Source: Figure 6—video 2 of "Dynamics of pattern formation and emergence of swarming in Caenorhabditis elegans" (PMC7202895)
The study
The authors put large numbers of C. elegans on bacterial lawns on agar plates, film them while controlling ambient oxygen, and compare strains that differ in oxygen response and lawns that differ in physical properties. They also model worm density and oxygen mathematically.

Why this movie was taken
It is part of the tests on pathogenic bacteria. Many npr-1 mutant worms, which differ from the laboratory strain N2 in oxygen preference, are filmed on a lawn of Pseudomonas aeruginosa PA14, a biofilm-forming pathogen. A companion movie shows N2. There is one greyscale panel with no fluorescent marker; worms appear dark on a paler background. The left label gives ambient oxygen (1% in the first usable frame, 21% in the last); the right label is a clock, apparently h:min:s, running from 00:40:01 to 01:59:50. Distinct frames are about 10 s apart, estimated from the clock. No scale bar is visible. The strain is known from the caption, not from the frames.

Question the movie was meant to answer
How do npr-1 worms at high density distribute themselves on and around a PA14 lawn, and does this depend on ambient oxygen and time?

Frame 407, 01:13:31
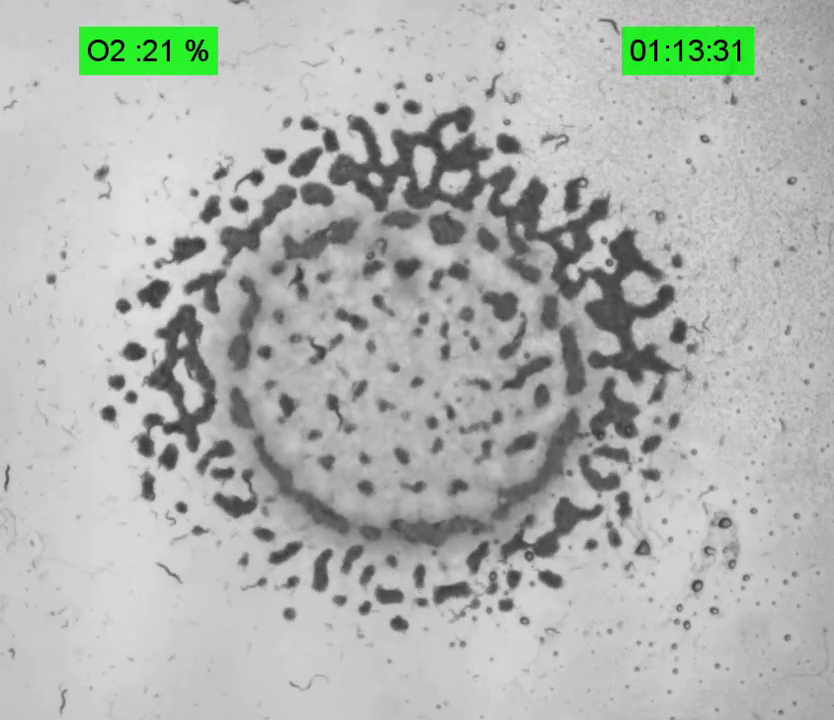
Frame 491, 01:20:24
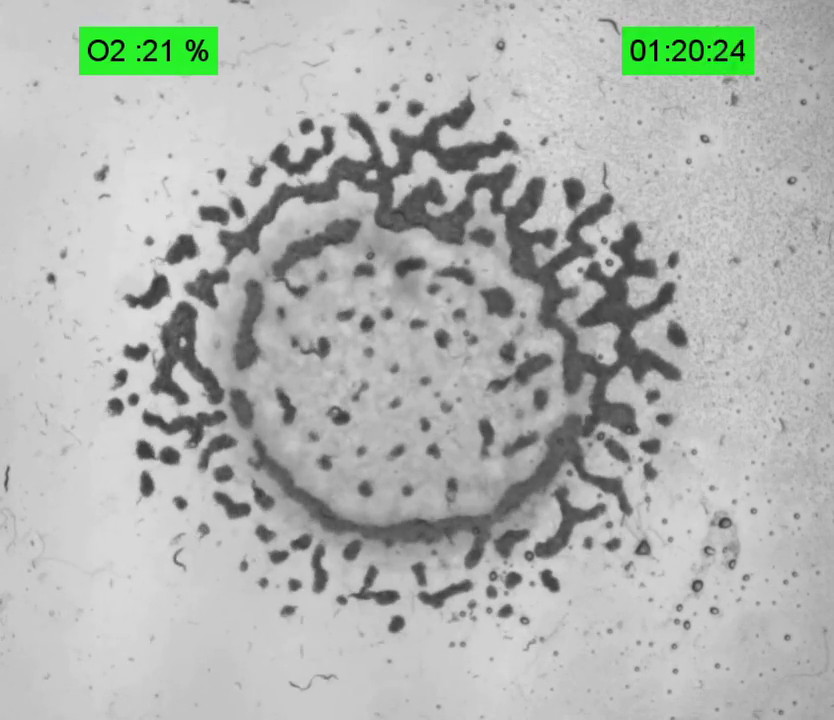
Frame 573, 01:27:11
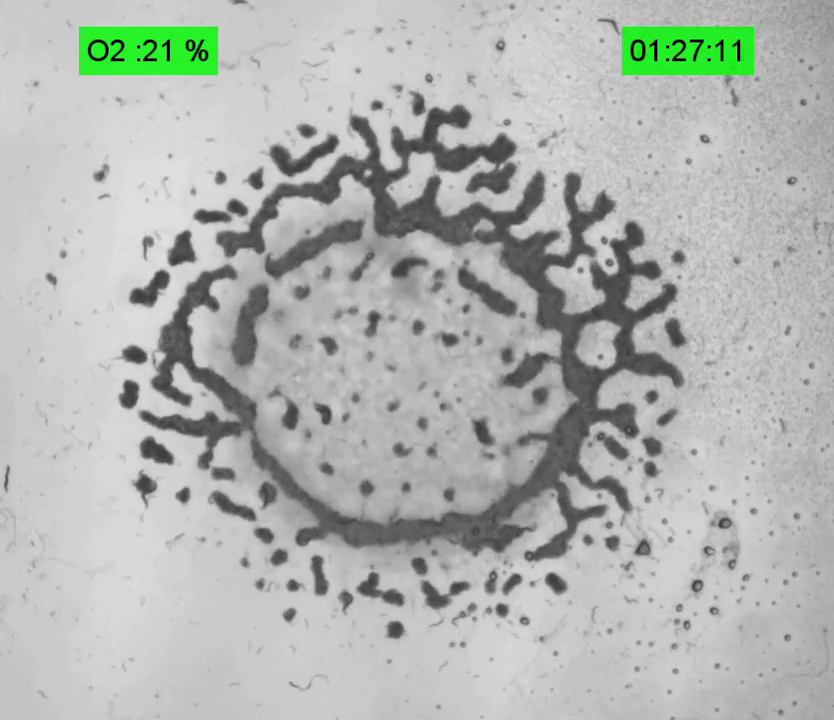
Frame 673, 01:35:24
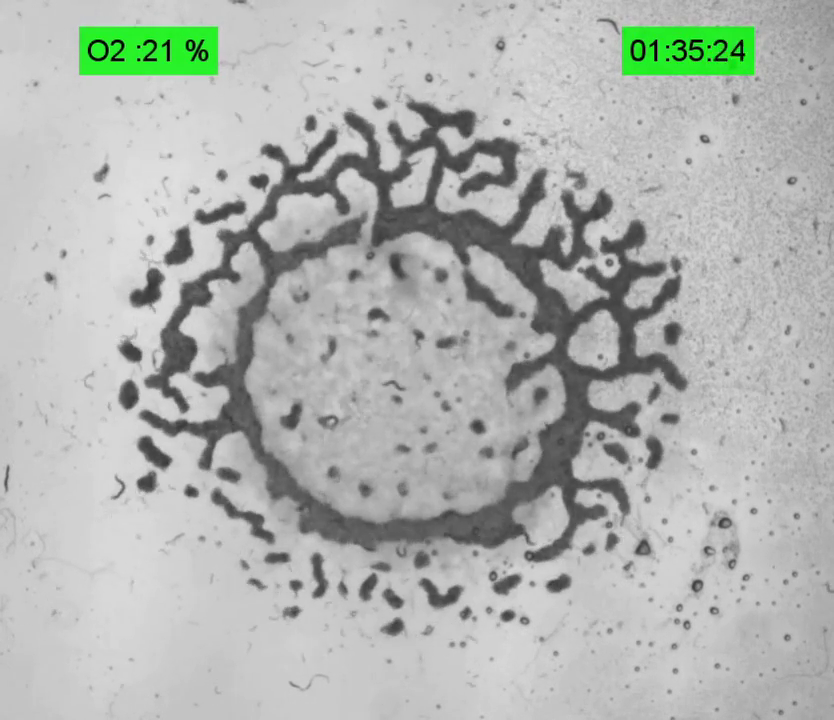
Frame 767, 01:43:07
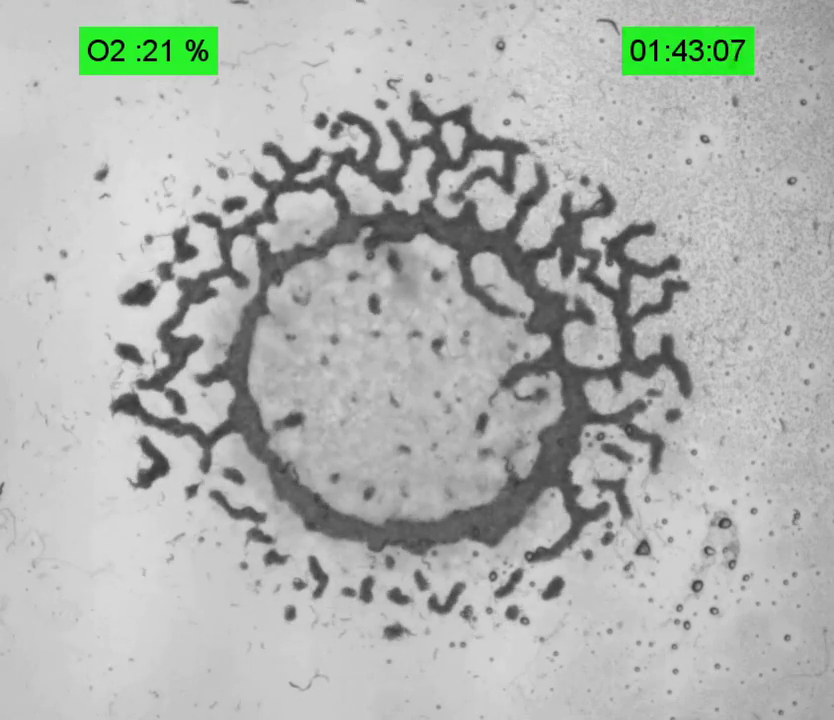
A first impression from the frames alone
The outer net coarsens and then reverses, from thick merged masses to long thin cords of near-uniform width. In the frames, cords thicken and small pores close until about 01:13–01:20. From about 01:27 to the end the same zone becomes a finer labyrinth, with longer thin branches, more open bays and many free tips pointing outward, at constant 21% oxygen. Established knowledge: simple phase separation or Ostwald-like ripening keeps coarsening and does not refine. Inference: a second, slower process takes over and selects a cord width. Candidates are food depletion under bulky masses, interiors becoming too hypoxic, or elastic or adhesive stretching between the ring and outer anchors. The summary notes the stretching but not that it reverses the usual coarsening direction.

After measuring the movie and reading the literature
Worm cords thicken, then thin into longer network
On the one plate filmed, at a constant 21% oxygen label, clumps of worms around a Pseudomonas lawn first merged into thick masses and then, with no fall in the area they covered, drew out into thinner, longer, somewhat more evenly wide cords that joined into a mesh; why is not known.

Limits first. This is one plate: 1 of 1 npr-1/PA14 movie shows the effect, in 2 of 3 sectors clearly. No replicate, labelled bacteria, local oxygen or humidity record exists, so the cause cannot be tested here.

What is seen. When oxygen was raised from 1% to 21%, worms around the PA14 lawn condensed into dark clumps and cords. In the net outside the central ring, mean cord width rose from 11.9 to 14.4 px by about 01:20, stayed there to about 01:27, and fell to 11.8 px by 01:59. Over the fall, cord length grew 47%, junctions rose from 31 to 59, and enclosed pores from almost none to about six. The change holds at 3 of 3 thresholds with negligible drift and further from the ring; the sparse bottom sector changes little.

Worms did not simply leave: covered area rose 10% and optical density 7%. Cord wider than 18 px dropped from 17% to 3%, but widths became only modestly more even. The first reader's many free tips are wrong, as ends fell. The mesh formed by bays closing (20) and pores splitting (10), none of 30 scored as opening inside a mass, by an unvalidated classifier. Frames show masses drawing out into sinuous cords that meet.

Controls are imperfect. On OP50, npr-1 nets coarsened in 2 of 2 movies, but in video 9 width also fell at break-up. N2 on PA14 never made a dense net.

The cause is inferred. A shift in bacterial supply, oxygen and motility is my best guess, following the paper's idea that worms cannot obtain enough PA14 bacteria. Evidence is weak and mixed: motion inside cords dipped near the turn and rose later, but only to its earlier level, and equally in the ring, which stayed thick; counts of free worms showed no clear trend. The ring band lost area as the net gained, yet the ring also moved inward. The paper says PA14 is eaten over more than a day. Hypoxic interiors, active elongation and a drying film remain open.

The paper reports coarsening to a plateau, transient clustering on PA14, and possible reversed Ostwald behaviour of B. subtilis holes. Fig 6d is a still of a similar net. Worm networks that divide and coalesce and oxygen-limited domains in Dictyostelium are known. What is left as new is the measured rise and fall itself, on one plate.

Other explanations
All untested as causes.
1. Hypoxic interiors select a width (microphase type), 20%. For: cord wider than 18 px nearly vanishes; oxygen sets domain size in Dictyostelium. Against: 0 of 30 holes opened in a mass; the ring stays thicker than the cords; OP50 masses stay thick at 20%.
2. Active elongation or buckling of bundles, 15%. For: cords become longer and sinuous at conserved area. Against: tips lengthen without an outer anchor; alignment and force not measured.
3. Water film or humidity drift, 12%. For: humidity reshapes worm networks. Against: nothing recorded either way.
4. Pathogen-specific response, 8%. Fits a PA14-only pattern, but lawn, worm number and geometry also differ.
5. Onset of ordinary break-up, as in video 9 at frames 946-982, 3%. Against: here cords stay compact and reconnect for 30 min.
6. Artefact or loss of worms, 2%. Against: checks.

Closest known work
Nearest opened: PMC7202895 (source; passages and figures): same plate type; coarsening to a plateau and reverse-Ostwald language for B. subtilis holes. Left as new: the measured rise and fall of cord width at constant oxygen and conserved area on PA14, one plate.
PMC6379388 (opened, passages): C. elegans bundle networks remodel by coalescence and division and depend on humidity; same mesh form, different culture and no coarsen-then-thin sequence in the passages read.
PMC9925768 (opened, passages): Dictyostelium domains with size set by adhesion versus oxygen depletion and aerotaxis; same kind of selected size, other organism, no overshoot in passages read.
PMC13252393 (opened, passages): branching network then travelling wave, N2 and DA609; network drains instead of refining.
PMC6522220, PMC8368178 (not opened, abstracts only): aggregation/swarming; colonies with Ostwald-like ripening.

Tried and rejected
Loss of worms from the net: rejected, area +10%, optical density +7%. Drift and threshold artefact: rejected. Contamination by the ring: rejected at r>230. More free tips: rejected, ends fall. Holes opening in masses: 0 of 30 births (classifier not validated). Rising free-worm number as evidence: dropped, object counts show no clear trend and the area measure may include net tips. Worm transfer from ring to net: not shown, ring shifts inward. OP50 never thins: narrowed, video 9 thins at break-up. Scale from worm length: abandoned, median 23 px from mixed objects. Replicate plate, bacteria, oxygen, humidity: not testable.

